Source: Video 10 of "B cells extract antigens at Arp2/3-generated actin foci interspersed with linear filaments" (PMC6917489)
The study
The authors image F-actin in B cells that contact antigen displayed on plasma membrane sheets (PMSs, a soft substrate made from sonicated HEK293T cells attached to glass), and test how the actin at this contact is organised, produced and used when cells take up antigen.

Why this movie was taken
It is part of the tests of B cell receptor signalling. Primary B cells from the spleen of Lifeact-GFP mice (Lifeact-GFP labels F-actin; shown in grey) were spread on PMSs loaded with anti-Igκ F(ab')2, a surrogate antigen that binds the receptor, and treated after spreading. Three panels, different cells in each: DMSO, the solvent control (left); PP2, a Src-family kinase inhibitor (middle); P505-15, a Syk inhibitor (right). TIRF microscopy, so only the part of the cell close to the substrate is seen. One frame every 100 ms, 500 frames; printed clock from 0.0 to 49.9 s. Scale not given.

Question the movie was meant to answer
Does inhibiting Src-family kinases or Syk alter the amount, arrangement or movement of F-actin at the contact, compared with the control?

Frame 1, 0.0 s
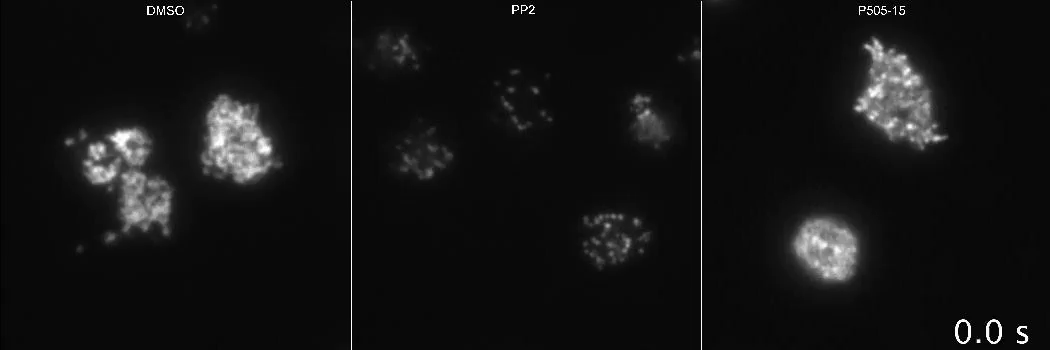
These are primary B cells gripping antigen on a soft membrane sheet, where the synapse must both signal and physically extract what the receptor has bound. Anti-Igκ engages the B cell receptor. From other work, Src-family kinases, chiefly Lyn, phosphorylate the receptor's ITAMs, Syk is recruited there and activated (PMC6591008), and downstream adaptors and GTPases drive Arp2/3- and formin-dependent actin assembly, which supports spreading and antigen internalisation. Because the drugs were added after spreading, the experiment asks whether ongoing kinase activity sustains the actin already built at the contact.

Lifeact-GFP shows that control cells hold a dense contact actin network, with bright foci joined by a mesh around darker gaps, and short protrusions at the margin. PP2-treated cells keep mainly small, separate F-actin puncta with little mesh between them, although one also holds a faint, continuous patch beside its puncta. Src-family activity therefore probably maintains most of this actin. The puncta could be surviving foci or the tips of membrane projections, and partial lifting from the substrate would also dim the TIRF signal. Cells given the Syk inhibitor have abundant F-actin, with many foci on a continuous background and, in one, spiky edges, suggesting less dependence on Syk at this stage. With different cells and no pre-drug frame, these are comparisons, not observed losses; turnover remains to be seen.

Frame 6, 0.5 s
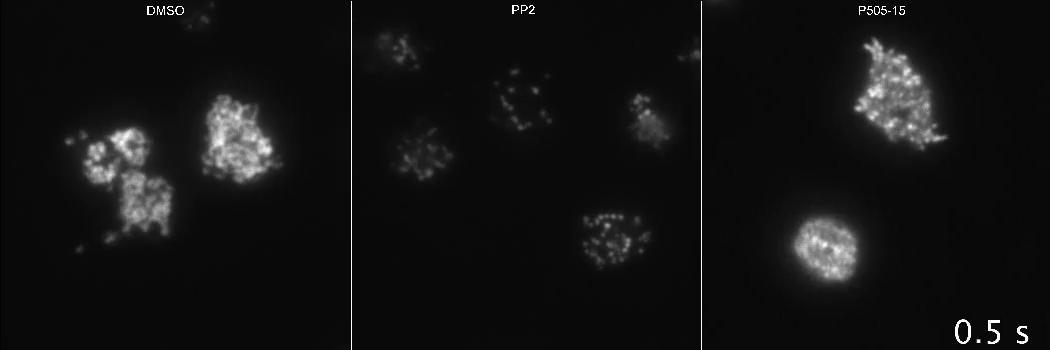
The contact actin holds its arrangement in all three conditions over this half second. Control cells keep the same mesh, dark gaps and marginal protrusions, while the PP2-treated cells' separate puncta and the Syk-inhibited cells' foci and spiky edges stay in place. Local brightness in the control mesh nevertheless shifts by 7-9%, about twice the change between consecutive frames, so slight remodelling is already under way.

This persistence shows that the puncta left under PP2 are actin structures held in place for at least this long, rather than momentary fluctuations in the Lifeact-GFP signal. It does not mean the filaments are static. In other cells, branched actin networks typically advance by tens of nanometres in this time, below what TIRF resolves, and individual subunits can exchange without changing a focus's shape. Whether the kinase inhibitors alter turnover, as well as the amount and arrangement of actin, therefore has to be judged over seconds.

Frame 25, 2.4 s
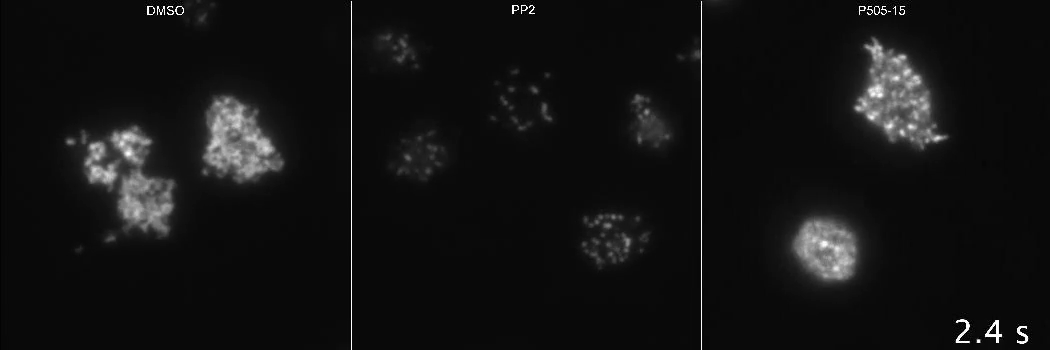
The control cells are now visibly rebuilding their contact actin while holding their overall footprint. In the lower cell of the cluster, F-actin gradually fills part of the notch between two marginal protrusions, and the mesh gaps inside it change shape. In its smaller neighbour, the actin around a dark gap thins on one side, so the ring loosens. Gain and loss within two seconds, without net spreading, fits local assembly balanced by disassembly, probably with Arp2/3 branching as a main source. Membrane moving into or out of the TIRF field could contribute.

Syk-inhibited cells also remodel: foci in the rounder cell rearrange and one brightens, while the spiky cell keeps its outline. Their local brightness changes only about half as much as the control's over these two seconds (11% against 17-21%), so remodelling continues with Syk inhibited but appears slower in these cells. In PP2-treated cells, most puncta keep their places, but in the upper central cell two puncta near one edge join into a bright, short streak, and no mesh forms. Sparse actin is thus not frozen, but whether each punctum turns over more slowly cannot yet be judged.

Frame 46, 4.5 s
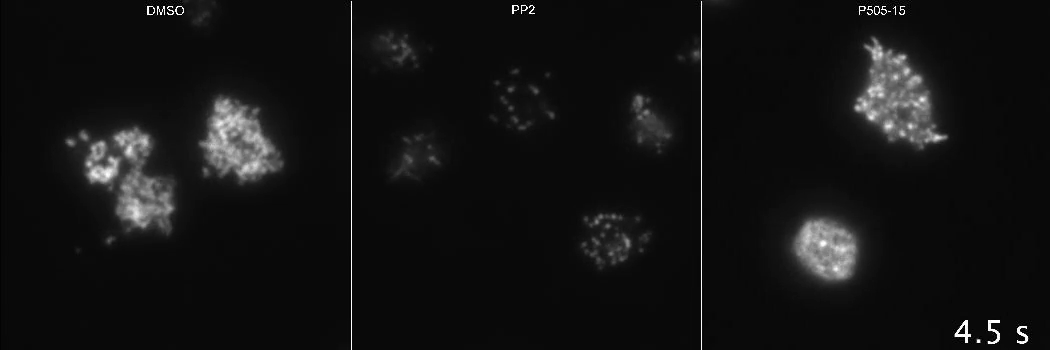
Control cells keep redistributing contact actin within a nearly fixed footprint, so assembly and loss appear to be locally regulated. In the lower cell of the cluster, F-actin concentrates toward one side of the contact while the mesh on the opposite side thins and its gaps widen. Its smaller neighbour gains actin in the patch beside its small ring. The large cell retains its central gap while the surrounding mesh rearranges. This probably reflects short-lived actin nucleation, although membrane moving closer to the substrate could also brighten a patch.

The PP2-treated cells now differ from one another. One replaces scattered puncta with short streaks on one side over about two seconds, whereas the cell with the most distinct puncta barely changes. The streaks could be membrane projections tilting or sliding along the substrate, so motion here need not mean new polymerisation. Neither cell rebuilds a mesh. Syk-inhibited cells keep their outlines and dense actin, with only modest rearrangement of foci.

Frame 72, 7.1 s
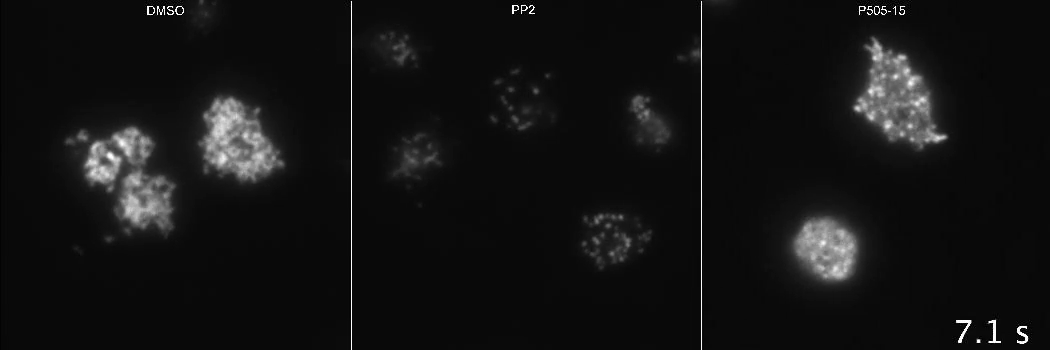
Control cells build new actin foci within about a second while the mesh around them continues to remodel. In the small cell of the cluster, a compact F-actin focus brightens beside a dark gap between about 4.9 and 5.8 s, then persists to 7.1 s. Its speed and confinement fit a local burst of nucleation, probably Arp2/3-driven, although membrane pressed closer to the substrate could also contribute. Such foci could help pull on antigen, but antigen is not visible here. The large cell's actin becomes denser above its persistent central gap, and the lower cell's mesh opens a clearer gap near one corner.

In the PP2-treated cell that had formed streaks, the longest of them blurs into haze with small puncta by 7.1 s, while a short streak on the opposite side remains. Loss of one streak within about two seconds favours mobile projections or short-lived filaments over stable bundles. The cell with the most distinct puncta largely keeps its pattern. The rounder Syk-inhibited cell's brightest foci dim slightly, but both cells retain dense actin and their outlines.

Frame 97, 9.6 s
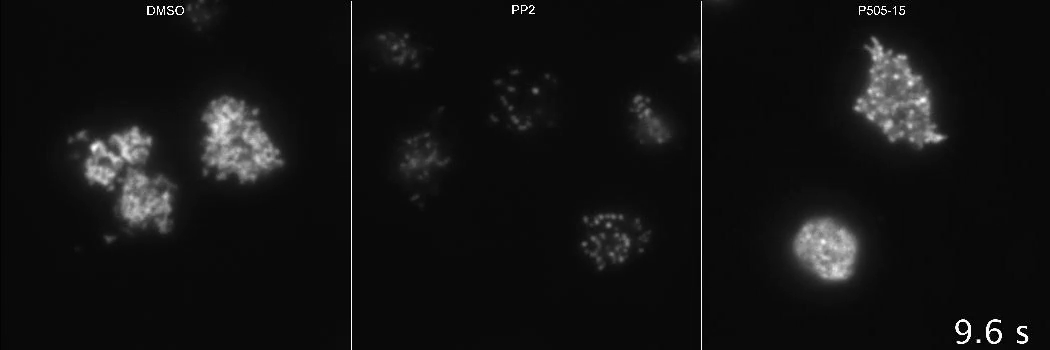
The control cells' actin foci prove short-lived and are replaced elsewhere in the same contact. In the small cell of the cluster, the focus beside the dark gap stretches into a short band and fades by about 8.4 s, roughly three seconds after it formed. From about 8.8 s a new focus brightens at the cell's outer margin, while the gap between them widens. The first fades in place before the second peaks, so separate bursts of nucleation followed by disassembly explain this better than one focus sliding, although local membrane lifting remains possible. The large cell keeps its footprint as its mesh rearranges.

PP2-treated cells still show some dynamics: the cell that had streaks gains faint puncta at its edges, and one punctum brightens in the upper cell, but the most punctate cell hardly changes. Residual actin or projections can therefore move or form without a mesh returning. Syk-inhibited cells keep dense actin and their outlines, with modest changes in foci.

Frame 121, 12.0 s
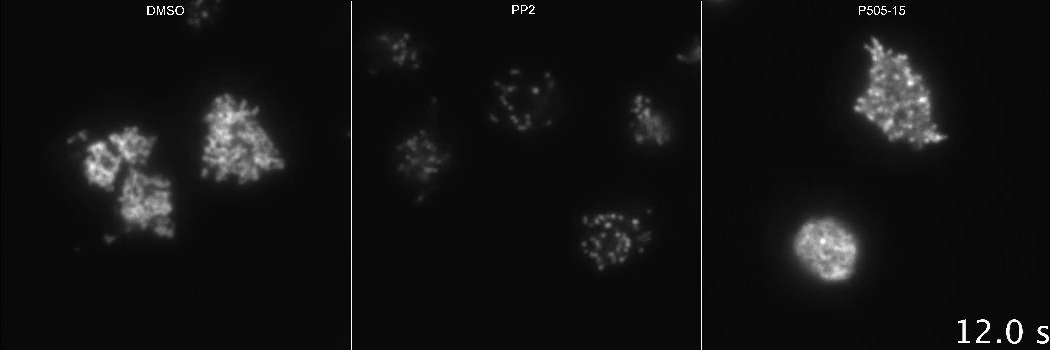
Control cells convert transient actin foci back into mesh, consistent with continual recycling of filaments at the contact. In the small cell of the cluster, the marginal focus loses prominence within little more than a second, and by 10.8 s F-actin forms a clearer ring around a dark gap that persists to 12.0 s. The ring is probably rebuilt by local assembly along the gap's edges, although redistribution of existing filaments could contribute. The lower cell first concentrates actin on one side, then opens a slit-like gap inward from its margin after about 11 s, while the large cell's mesh opens gaps and short protrusions stand out at its edge. Local disassembly or membrane lifting could open these spaces.

Under PP2, the upper central cell gains a faint haze among its puncta and its F-actin signal rises by about a third, without mesh forming; membrane settling closer could produce this as readily as assembly. The formerly streaked cell keeps a thin projection beyond its edge. Syk-inhibited cells keep their outlines and dense actin, rearranging only individual foci.

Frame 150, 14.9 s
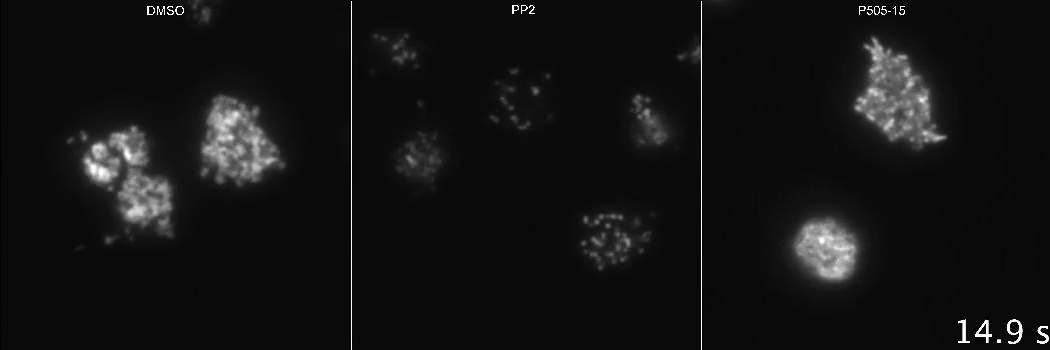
Control cells concentrate actin locally in all three contacts of the cluster within the same few seconds, each at its own site. The overlap could reflect a shared cue or chance; one coincidence cannot separate them. In the small cell that had formed a ring, F-actin thickens on the ring by about 12.5 s, then spreads into the gap, leaving a dense patch and a much smaller ring by 14.9 s. The other small cell builds a bright streak at the edge facing its neighbours by 13.0 s and still holds it two seconds later. The lower cell closes its slit, so that opening was reversible, and gathers actin near its lower margin. Arp2/3-driven nucleation probably underlies these gains, although closer membrane apposition could add signal.

Under PP2, the upper central cell loses its haze and several puncta dim, and the formerly streaked cell loses the spot trailing beyond one edge while keeping one beyond the opposite edge; no comparable dense patches form. Syk-inhibited cells keep dense actin and their outlines while foci and short streaks rearrange, with local brightness changing only about half as much as in the control.

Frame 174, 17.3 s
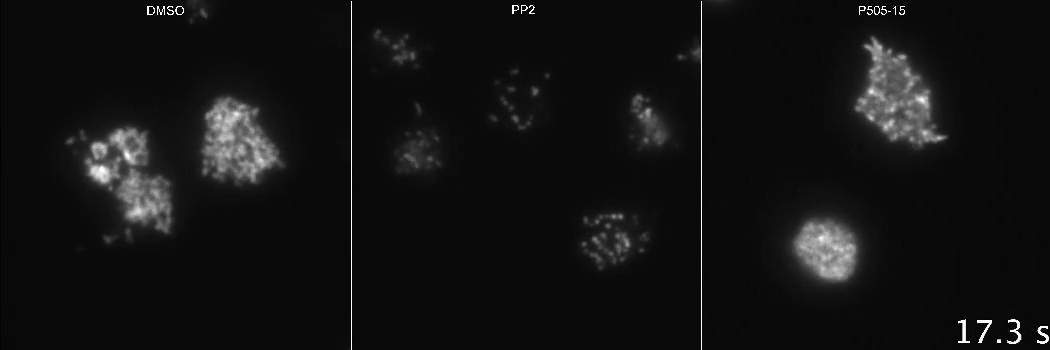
Control cells now hold some actin assemblies for several seconds while the mesh around them keeps turning over, so lifetimes vary within a contact. In one small cell of the cluster, the streak facing its neighbours persists throughout, more than four seconds after it appeared, as a gap beside it becomes better defined. Its partner keeps the small ring, and its dense patch draws into a more compact mass. Continued nucleation or crosslinking could sustain these structures; myosin contraction could help compact the patch, but neither is labelled. The lower cell's marginal patch weakens, and the large cell's upper concentrations give way to a more even mesh, suggesting local disassembly balanced by assembly elsewhere.

Under PP2, the spot that the formerly streaked cell has kept beyond its edge lengthens into a short, thin projection, while the most punctate cell largely keeps its pattern and no mesh returns. In the Syk-inhibited cells, the rounder cell's brightest focus fades and the spiky cell's inner mesh thins in places, yet both keep abundant actin and their outlines.

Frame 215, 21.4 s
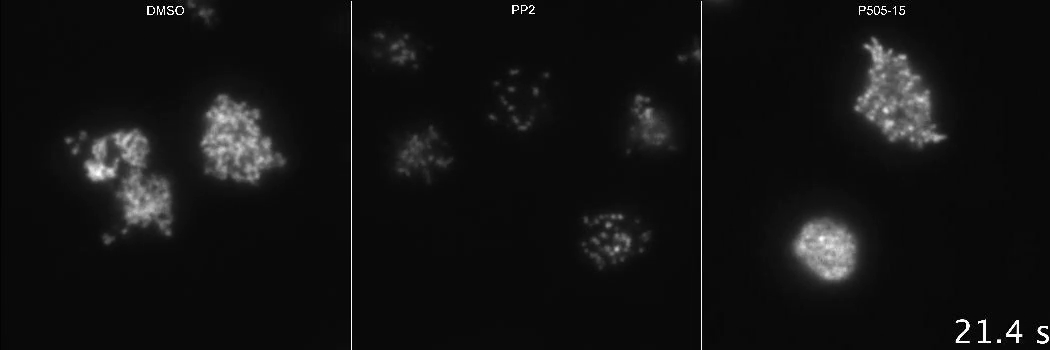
Control cells dismantle even their longer-lived actin assemblies, so these too belong to the turning-over network. In one small cell of the cluster, the streak facing its neighbours shrinks to a small focus and merges into the mesh by about 20 s, roughly seven seconds after it formed. Its partner's ring fills from about 18.7 s and becomes a compact, elongated patch, while its dense mass broadens toward the neighbouring cells. The ring probably closes by assembly from its edges, although inward collapse is possible. The lower cell loses its marginal patch and its lower corner narrows to a thin protrusion, suggesting local disassembly or membrane lifting.

Under PP2, the formerly streaked cell extends several faint, thin projections from about 20 s, more than before, so residual Src-family activity or an independent pathway may support them. The most punctate cell keeps most puncta in place as some change brightness. Syk-inhibited cells keep their outlines and dense actin as inner foci rearrange, but more foci hold their places than in the control mesh, which suggests slower turnover rather than turnover like the control's.

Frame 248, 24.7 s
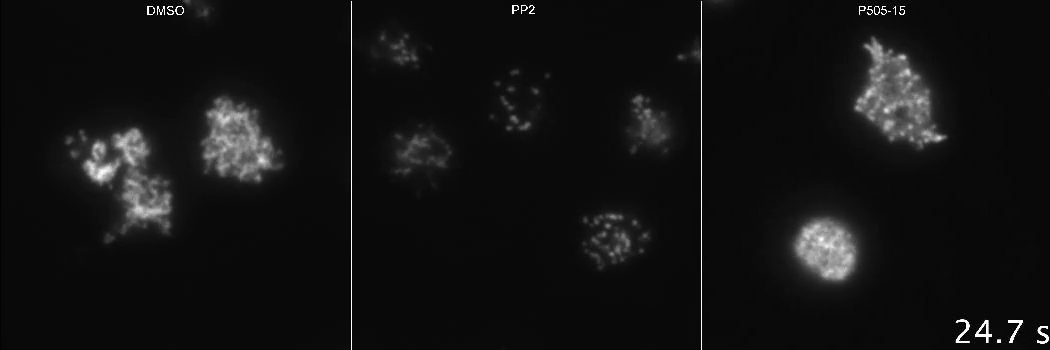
Control cells can reopen a gap they had just filled, so assembly and disassembly alternate at the same site. In one small cell of the cluster, the compact patch clears at its centre and is a ring again by about 22.5-23 s, while the dense mass beside it persists. The thin actin bridge to its partner also disappears, and that partner loses mesh until it is more compact. The reformed ring probably reflects local filament loss with renewed nucleation around the edge, although the central membrane could have lifted. In the lower cell, F-actin gathers into a band as gaps widen above it, and its thin protrusion becomes better filled, so loss and gain occur side by side.

Under PP2, the formerly streaked cell replaces its projections with short, partly linked streaks over a slightly wider area. This is the nearest approach to a mesh so far, but it remains faint; the most punctate cell keeps most puncta in place. The spiky Syk-inhibited cell refills the inner region that thinned earlier and begins to thin another nearer one edge, keeping its outline, so its mesh can still be rebuilt; the rounder one stays dense.

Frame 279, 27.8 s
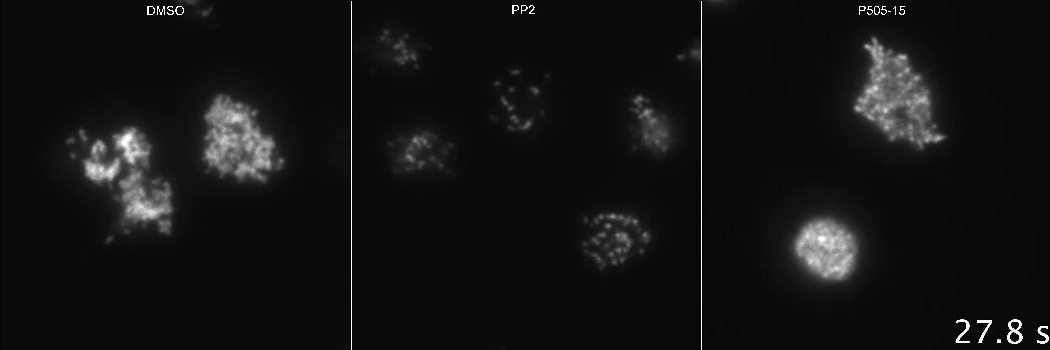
Control cells pair local actin assembly with clearance in the same contact, keeping their synapses structurally labile. In the small cell that had just become more compact, F-actin builds into a dense focus near its upper margin from about 25.4 s and is brightest near 27.8 s, while gaps open beside it. This suggests a new nucleation burst, although closer membrane apposition could contribute. Its partner keeps the reformed ring and dense mass, so this ring now outlasts the earlier one. The lower cell loses mesh progressively from its upper interior, leaving a deep gap above the persistent actin band, and its thin protrusion thins to a nearly isolated tip. Disassembly or membrane lifting could explain both.

Under PP2, the formerly streaked cell's linked streaks gather into a curved chain of foci with fewer strands around it, so actin stays partly linked without becoming dense. The most punctate cell keeps its pattern but gains puncta along its row. The spiky Syk-inhibited cell's thinned region deepens into a clear gap while foci around it persist; the rounder cell stays dense.

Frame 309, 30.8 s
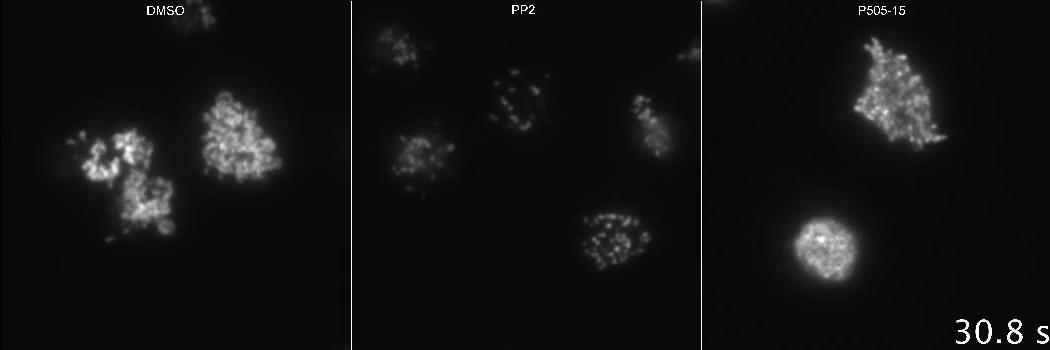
Control cells keep reshaping their actin into small loops and arcs around cleared spots, so the network's geometry turns over even where its bulk persists. In the lower cell of the cluster, the corner thins to a narrow diagonal protrusion by about 29.3 s, then becomes a small round, ring-like structure by 30.3-30.8 s. New assembly around a patch of membrane could produce this, as could a projection folding or pressing against the substrate. The band above it weakens while the deep gap persists. In one small cell, the reformed ring loosens into an open hook; in its partner, the dense focus elongates inward, then divides into two dense patches by 30.8 s. The large cell widens a gap near its lower margin within an almost unchanged footprint.

Under PP2, the formerly streaked cell keeps its curved chain of foci and gains faint haze and outlying puncta over a slightly wider area, again without a dense mesh, while the most punctate cell keeps most puncta in place. Syk-inhibited cells retain dense actin and their outlines, with only modest changes in foci.

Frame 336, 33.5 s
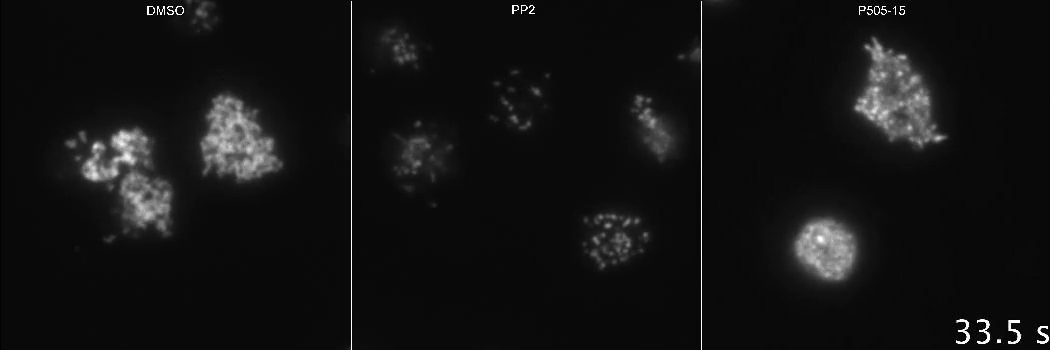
Control cells refill much of a cleared region within seconds, so the gaps in their synapses are temporary openings in an actin network that can rebuild. In the lower cell of the cluster, F-actin closes the deep gap from its edges, leaving a small, well-defined hole by about 32.2 s that is still open at 33.5 s, while the corner ring collapses into a short projection and is largely absorbed into the margin. One lower side meanwhile thins, so gain and loss run together. Renewed nucleation at the gap edges probably drives the filling, although membrane settling back onto the substrate could contribute. The hooked small cell and its partner regain an actin link by 33.5 s, though TIRF cannot show whether their membranes join. The large cell extends a thin marginal protrusion from about 32.2 s and clears a central gap again.

Under PP2, the formerly streaked cell keeps its curved chain and adds faint streaks and a few outlying puncta, still without dense mesh, and the most punctate cell keeps most puncta in place. The spiky Syk-inhibited cell still holds its inner gap as foci gather beside it; the rounder one stays dense.

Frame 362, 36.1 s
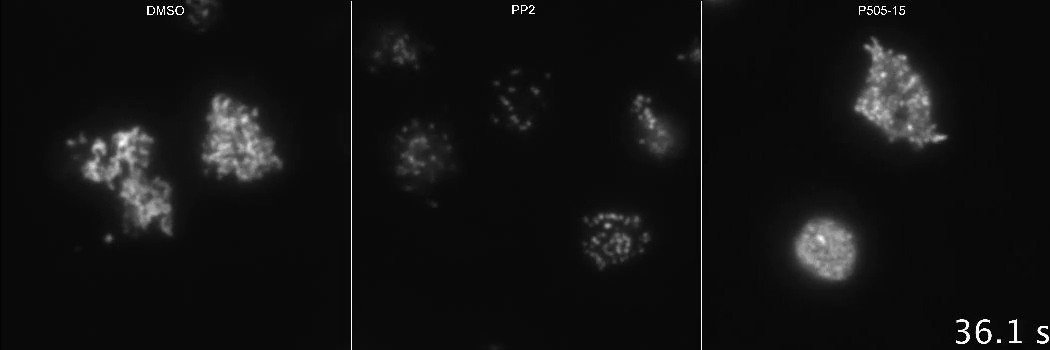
Control cells clear one part of a contact while keeping actin rebuilt in another, so assembly and loss are set locally. The lower cell of the cluster, which had just refilled most of its deep gap, goes on losing F-actin along one lower side, a loss already under way at 33.5 s. By 36.1 s only a faint haze remains there, while dense mesh persists across the rest and tapers into a pointed corner. Local disassembly could leave this, but the haze also fits actin lifted slightly away from the substrate. In the large cell, the central gap fills, the mesh coarsens into short strands, and a focus brightens near one margin from about 35.2 s, probably through new nucleation plus filament clustering. A small cell's upper focus brightens from about 34.4 s and is still bright at 36.1 s.

Under PP2, the formerly streaked cell's outlying streaks shorten to puncta around its curved chain of foci, and the most punctate cell keeps most puncta in place. Both Syk-inhibited cells keep their outlines and rearrange foci only modestly, but the rounder one loses about 8% of its F-actin signal in this interval, more than the spiky one, through net loss or slight lifting as well as bleaching.

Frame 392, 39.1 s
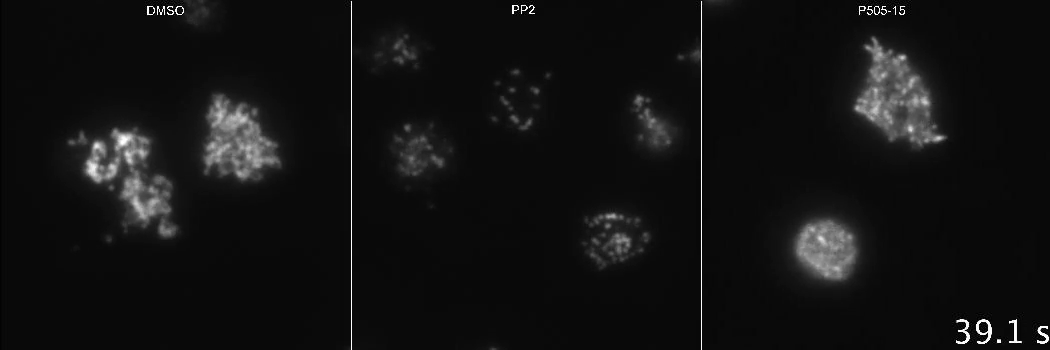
Control cells can rebuild the same kind of actin structure at a site where it was recently lost, suggesting that local membrane shape or signalling favours repeated assembly there. The lower cell's pointed corner rounds into a knob by about 37.1-37.6 s and remains as a small, ring-like lobe on a thin neck at 39.1 s, much like the ring seen near this corner at 30.8 s. Meanwhile, F-actin thins across the interior and gaps widen, leaving strands and a loop at the opposite margin. Renewed nucleation around a membrane bulge could form the lobe, though a protrusion folding onto the substrate would look similar.

One small cell's hook thickens into a bright crescent as the actin link to its partner breaks; the partner's upper focus dips only slightly and then strengthens. The large cell rearranges its mesh within its footprint.

Under PP2, the formerly streaked cell breaks up its curved chain and gains brighter puncta and a short streak on one side, without dense mesh; in the most punctate cell, puncta at the centre begin to crowd together. Syk-inhibited cells keep their outlines, but the rounder one continues to dim, about 18% since 30.8 s.

